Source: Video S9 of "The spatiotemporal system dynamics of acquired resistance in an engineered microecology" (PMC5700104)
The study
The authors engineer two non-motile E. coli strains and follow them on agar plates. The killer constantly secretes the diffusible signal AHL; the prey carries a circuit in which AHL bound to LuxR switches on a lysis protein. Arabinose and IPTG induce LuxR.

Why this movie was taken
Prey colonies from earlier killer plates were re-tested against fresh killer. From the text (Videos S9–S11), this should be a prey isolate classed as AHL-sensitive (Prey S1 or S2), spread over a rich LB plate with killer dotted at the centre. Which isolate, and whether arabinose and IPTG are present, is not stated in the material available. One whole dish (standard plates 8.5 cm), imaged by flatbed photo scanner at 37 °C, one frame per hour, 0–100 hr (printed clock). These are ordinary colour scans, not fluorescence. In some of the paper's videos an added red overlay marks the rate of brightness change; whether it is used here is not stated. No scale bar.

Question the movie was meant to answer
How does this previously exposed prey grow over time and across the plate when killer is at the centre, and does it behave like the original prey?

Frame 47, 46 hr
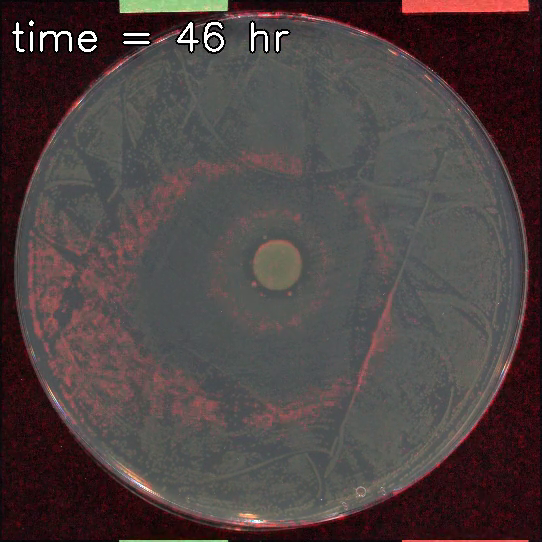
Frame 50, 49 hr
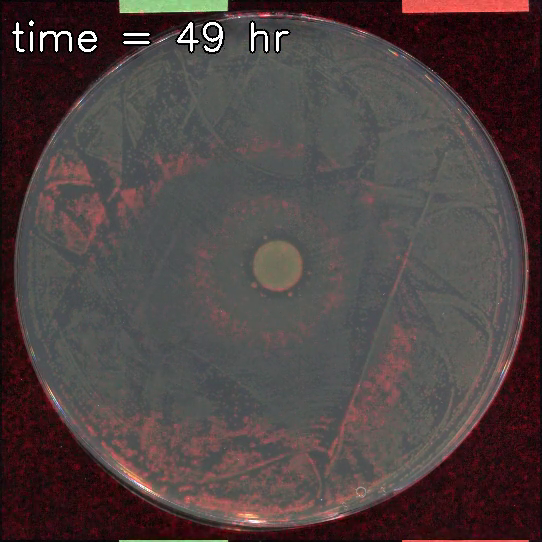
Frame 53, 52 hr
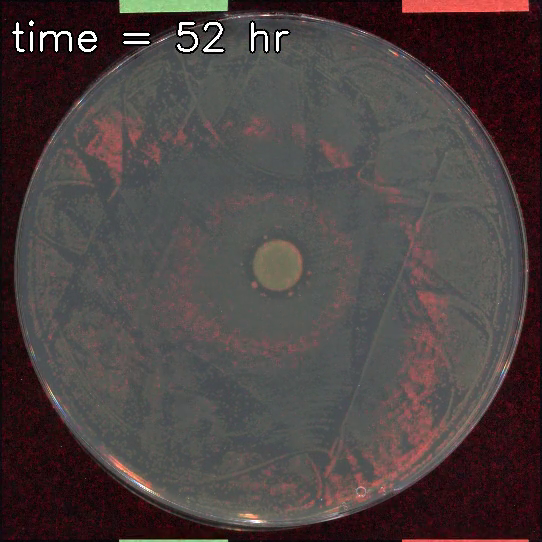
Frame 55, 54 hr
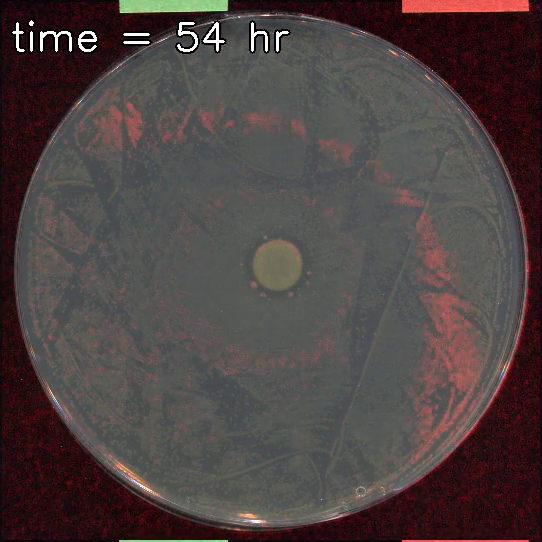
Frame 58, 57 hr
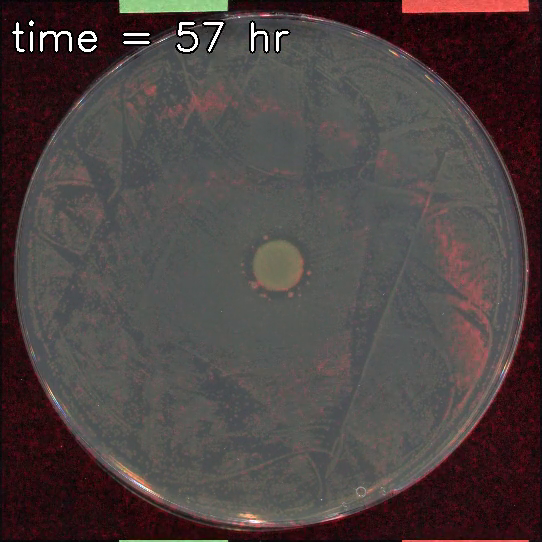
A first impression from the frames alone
A gain wave follows the loss wave over the same ground, about 10-15 hours later. Seen: lawn dims as the first front passes, then a weaker signal retraces the ground and the lawn lightens. Examples are the left margin (loss about 44-48 hr, activity again from about 54 hr) and the area beyond the streak (loss about 48-60 hr, gain about 60-75 hr). In places the final brightness exceeds that before the loss (notes). Inference: a roughly conserved lag across regions that fire many hours apart suggests a cell-level sequence, such as partial lysis followed by survivor regrowth on released nutrients, rather than one gradient sweeping the dish. Alternatives are a metabolic switch or changes in cell size or debris that alter scattering without changing cell number.

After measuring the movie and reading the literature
A dimming wave, then a brightening wave
On this plate a fast dimming front sweeps the lawn of engineered E. coli, and typically about 10 hours later a weaker brightening front crosses the same ground and in most places leaves the lawn brighter than before, though why is untested.

When a front of dimming crosses a bacterial lawn, is that ground finished? On this plate it is not. But what the later brightening consists of cannot be tested from a scan: there are no cell counts, no microscopy and no lysate control.

The coloured overlay shows how fast brightness changes, not its direction, so I read direction from the green and blue channels. Maps and kymographs show a sharp loss front leaving the killer at about 35-40 h and reaching the far edge near 60 h, with a weaker gain front behind it. Of 279 blocks with a strong loss, 278 have their fastest gain after it and 276 have it 5-21 h later, even though gain was searched over all hours. After whole-plate changes are removed, 265 of 279 still do. In all 89 blocks that could be compared with ground not yet lost at the same hour, the crossed ground gained more. In 233 of 279 the lawn ends more than two grey levels above its earlier level, beyond the drift of about 1.5 on two plates without a wave. The upper right edge does not fully recover.

The lag is not conserved. It is about 10 h where loss came early and about 20 h where it came last. At matched radius, later loss means later gain, which argues against one gradient spreading from the killer.

The other plates limit the claim. On S4, the original prey, a gain ring is clear only near the killer; 166 of 173 testable blocks gain more than unlost ground, but gain time does not follow loss time plate-wide (rho 0.07). S5, without killer, recovers weakly and late, and S16 fails the block test. The lawn-wide travelling gain is therefore shown on one plate only.

The best reading is partial cell loss followed by growth of survivors, at about even odds. The S9 rise is diffuse, hardly changed by masking bright spots, and on S4 the excess gain has nearly the colour of first growth. Against this, the rise is small and depends little on how dense the lawn was, so a change in shape, debris or film stays a serious rival. Released nutrients may help or hinder E. coli.

The paper partly has this. Its S4 heat map plots the dip and later rise, and its snapshots contain the inner ring without comment. Its text reports one wave and then resistant colonies, and its model shows the same. What is left is the second, opposite-signed front on S9. Viable counts before, at and after the minimum would decide.

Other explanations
1. Optical change without growth (cell shape or size, debris, drying or spreading of a lysed film, pH), about 0.3. For: small change, gain nearly independent of starting lawn, flat minimum lasting up to about 10 h in late sites. Against: on S4 the excess gain has nearly the colour of first growth; on S9, 233 of 279 blocks end >2 levels above pre-loss. Not excluded.

2. Resistant mutants as the whole cause in S9, about 0.12. For: late spots; IS10 mutants found in this system. Against: masking visible spots barely changes the gain. Micro-colonies too small to see cannot be excluded and would merge with the best reading.

3. A second killer-borne front moving by distance alone, about 0.07. For: S6 has an outward gain ring at 20-40 h without a loss wave, and S4's gain ring is clear only near the killer. Against: S9 gain time follows loss time (R2 0.83) rather than distance (0.23) and differs at matched radius.

4. Drift, lamp steps or overlay as the cause of the S9 gain front: about 0.01. Against: 89 of 89 same-clock comparisons positive; 265 of 279 blocks within 5-21 h after whole-plate changes are removed. Drift does inflate final brightness.

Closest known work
PMC5700104 (opened; source; nearest): loss wave followed by growth. Same: the dip and later rise are plotted for the original prey. Differs: credits round resistant colonies and reports one wave. Left as new: the diffuse, signed gain front on S9, its tie to local loss time and its lengthening lag.

PMC8902688 (opened, passages): dead or lysed E. coli can feed neighbours when nutrients are scarce but lower final density in rich medium. Mainly liquid growth assays, no wave.

PMC10117723 (opened, passages): Streptomyces phage plaques enlarge, then regrow into the cleared zone from about 42 h. Same loss-then-regrowth on a lawn; different organism, agent and cause.

PMC10079935 (not opened, opening only): a small fraction of long-term stationary E. coli survive on resources from nonviable cells; no spatial wave.

PMC4305986 (not opened, opening only): genetic lysis circuit for population control.

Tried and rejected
Overlay as a signed measure: rejected, it is unsigned. 
Fixed lag: rejected, it lengthens. 
Lag set by radius: rho 0.03-0.04. 
First regression of gain time on loss time: not accepted alone, because gain was searched only after the loss and null plates gave r2 0.46-0.51; replaced by the unconditioned search in a check. 
Repeat of the plate-wide gain front in S4, S5, S16: came out against. S4's unconditioned raw search mostly picks late gains (35 of 402 within 5-21 h); with common mode removed, 127 of 402 gain before loss. 
S6: 31 of 549 blocks pass the loss threshold, within a whole-plate dip at about 46 h on maps; 0 of 31 have gain at 5-21 h after common mode is removed. 
Starting density as the main cause of lag: weak (rho 0.34). 
Visible colonies as main source of gain: rejected by masking. 
Literature searches found no two-wave sequence in an E. coli lawn; they cover titles and abstracts of open papers only.

